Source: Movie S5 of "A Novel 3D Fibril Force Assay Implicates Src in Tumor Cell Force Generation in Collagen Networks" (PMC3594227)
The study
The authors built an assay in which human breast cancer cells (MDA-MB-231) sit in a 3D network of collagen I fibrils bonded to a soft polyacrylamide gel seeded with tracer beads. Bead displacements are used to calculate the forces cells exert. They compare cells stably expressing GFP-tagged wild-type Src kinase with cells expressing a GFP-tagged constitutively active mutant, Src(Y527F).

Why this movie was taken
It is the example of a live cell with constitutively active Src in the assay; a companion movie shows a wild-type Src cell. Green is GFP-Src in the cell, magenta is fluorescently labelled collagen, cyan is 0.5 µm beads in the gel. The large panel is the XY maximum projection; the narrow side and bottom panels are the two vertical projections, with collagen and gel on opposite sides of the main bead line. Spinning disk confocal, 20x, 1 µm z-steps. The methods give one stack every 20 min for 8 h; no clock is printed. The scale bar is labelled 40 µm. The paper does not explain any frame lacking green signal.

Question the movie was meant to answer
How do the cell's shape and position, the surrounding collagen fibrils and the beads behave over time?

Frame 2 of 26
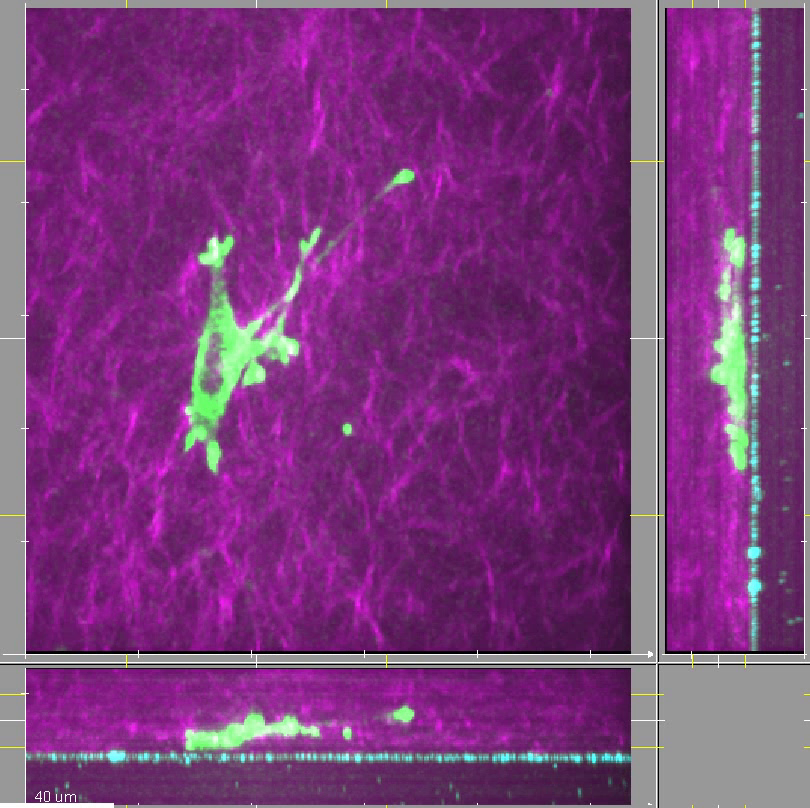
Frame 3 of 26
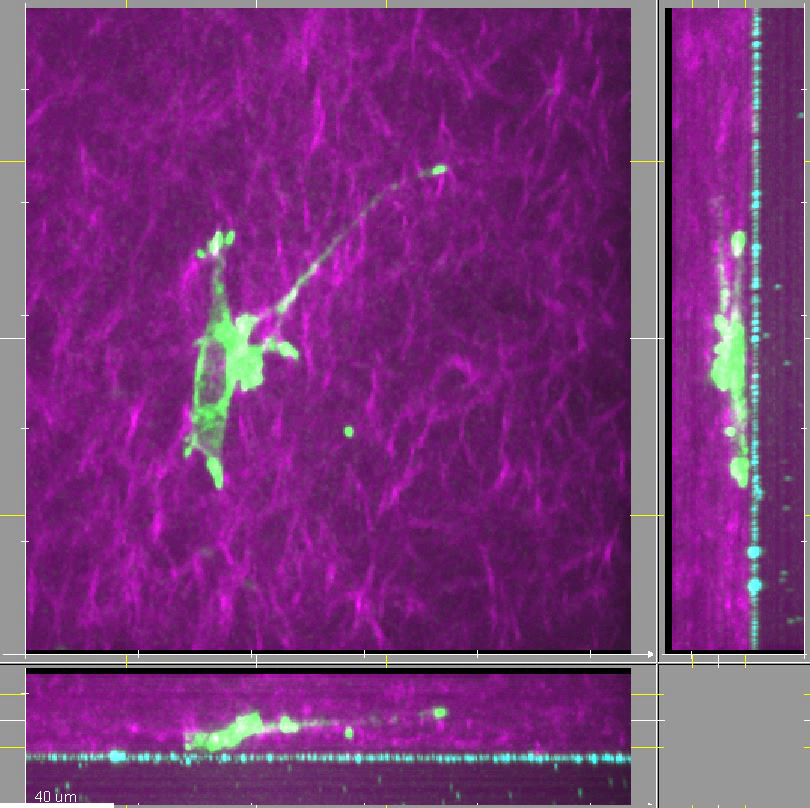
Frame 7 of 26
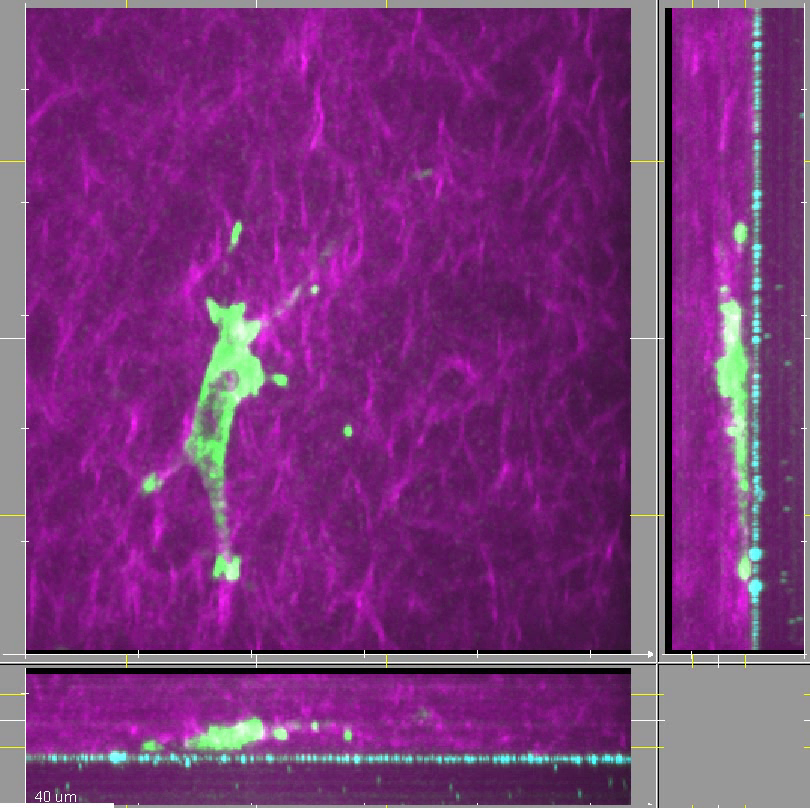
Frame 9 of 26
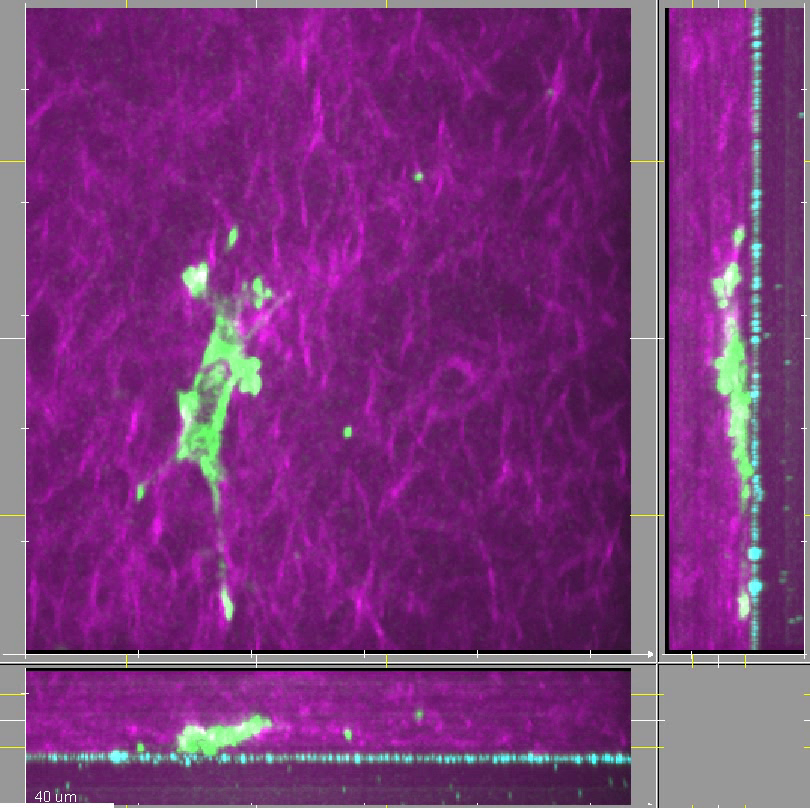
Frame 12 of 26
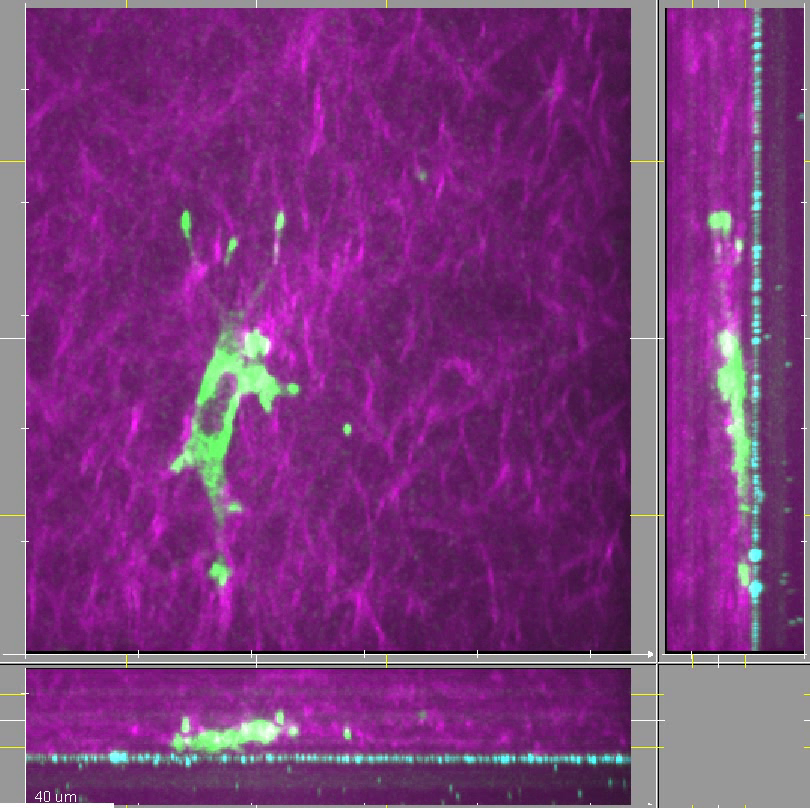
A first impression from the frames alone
The pull rotates from the long axis to the flanks while the cell stays elongated. Frames: at first, beads beyond the two ends sit up to about 1 µm inward. From frame 14 the largest displacements, 2–3 µm, lie beside the body, under lobes at gel level, although the cell keeps long arms at its ends. Knowledge: elongated cells usually pull hardest along their long axis, at protrusion tips. Inference: the traction axis is uncoupled from cell shape, perhaps because flank adhesions lie on the stiffly anchored fibrils near the gel. The long arms lie higher in the collagen, so their force may be under-reported.

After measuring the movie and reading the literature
Strongest gel pull moves from cell ends sideways
In one cancer cell, the spot where the soft gel underneath is dragged most moves from near the cell's ends to beside its body, but the direction of the drag does not turn sideways and some pull at one end may continue.

In this assay a cell in collagen pulls on a soft gel below, and beads in the gel record the pull. The first reader saw the pull rotate from the cell's long axis to its flanks. In this one cell, the site of strongest displacement does shift. The direction of pull does not turn in the claimed way.

Side panels of S5 and the beads in Movie S7, which shows the same cell, were tracked. Early, the authors' maps show two end spots. Against cell-free frame 1 only the lower end is clearly drawn in, by 2.2-2.8 µm in frame 5; the upper end moves no more than the far field. From frame 14 a bead by the left flank moves 7.4 px, about 2.5-3.2 µm, and rises toward the cell. In frames 25-26 beads to the right move instead. The largest displacement lies more than 45° off the cell axis in 8 of 13 late frames, but in frames 25-26 it is only 27-29° off. The contractile moment axis is 37-85° off in 13 of 13 late frames, against 6-13° in 5 of 5 early ones; yet contraction dominates in only 1 of those 5. Bead directions go the other way: across the axis in 5 of 5 early frames, more along it later.

Why the site shifts is untested. Lobes come down near the gel as each event begins, 2 of 2. However, the left bead relaxes while its lobe is still low, other low green gives no jump, and the correlation is no better than circular shifts. So closeness to the gel may help but does not suffice. The authors set zero at each bead's median over the movie, which hides steady pull. Against frame 1 convergence is 2.04, then 1.15, then 0.59 µm, which suggests lasting end pull, though a fixed frame-1 offset could mimic part of it.

Movie S7 plots the shift and Fig. 6 freezes one moment; the text does not discuss it. The nearest paper opened reports dipole-like contraction of elongated MDA-MB-231 cells with local fluctuations from uneven adhesions. This is a single timed case of that kind. The one wild-type cell also has moving hot spots, so nothing here is specific to active Src. A test needs fibril displacement at each depth, a true relaxed reference and more cells; none can be run on these files.

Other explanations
1. True turn of whole-cell contractility off the long axis (about 10%). For: moment axis 37-85° off in 13 of 13 late frames. Against: vector directions become more axial, not less; the sites act one after the other; lower-end displacement may persist.

2. Median zero reference (about 80% that it distorts the apparent switch; about 5% that it explains all). Methods set zero at each bead's median over time, which removes steady pull and gives extensile values in early frames. It cannot create the 7.4 px left-bead move, seen in raw positions. Note that S7 f20-f24 still show a weaker spot toward one end, so end signal is not wholly erased.

3. Lobe closeness with constant force (about 25%, overlapping the best explanation). Timing of onset fits 2 of 2 events; relaxation and the other low-green frames do not. Upper arms are about 4.5-14 µm up in late frames, so their force may be under-reported. Needs fibril displacement at each depth; cannot be done on projections.

4. Drift, focus, misidentified beads, dim frame 17 (<3%). Far-right beads stay within 0.12 µm; frames 16 and 18 agree.

5. Pushing (<5%). Weighted displacement is inward (0.61-0.85) in main frames 14-21 and 0.75-0.88 in 25-26. In frames 2-6 it is not consistently inward (-0.43 to +0.11), probably because of the median zero.

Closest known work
Nearest opened: PMC4909212 (passages): MDA-MB-231 in collagen; elongated cells contract as a dipole, with fluctuations assigned to gel heterogeneity, cell shape and uneven adhesions. Same line and matrix; before/after inhibitor, no time course. What is left as new is only the timed shift of the strongest site in one elongated cell.

PMC3594227 (source, opened): same cell, maps in Movie S7, shift not discussed.

PMC6396918 (passages): keratocytes on flat gels; the largest dipole follows the long axis in the isolated control and deviates during turning. Same measure, different cell and cause.

PMC6411852 (passages): time-varying 3D fibroblast forces; polarised cell pulls at both ends; reference from an inhibitor. No site shift in passages read.

PMC7374753 (abstract opening only): force-exerting lateral protrusions in fibroblasts on fibres. Closest biology for side pulling; not opened, so a lead.

PMC3316584 (abstract opening only): 3D tractions of invading cancer cells.

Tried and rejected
Small-window side-panel correlation against frame 1: false 9-10 px jumps in sparse regions. Mean inward displacement by angular sector: diluted and biased by the median zero; ends 0.09 µm or less throughout. Direction order: came out against rotation, and noisy when displacements are small. Lobe height versus bead: not beyond circular shifts. Active versus wild-type Src: one cell each, no test. 2D displacement against frame 1: impossible, since S5 hides XY beads and S7 starts at main frame 2. Depth-resolved fibril tracking: impossible on projections.

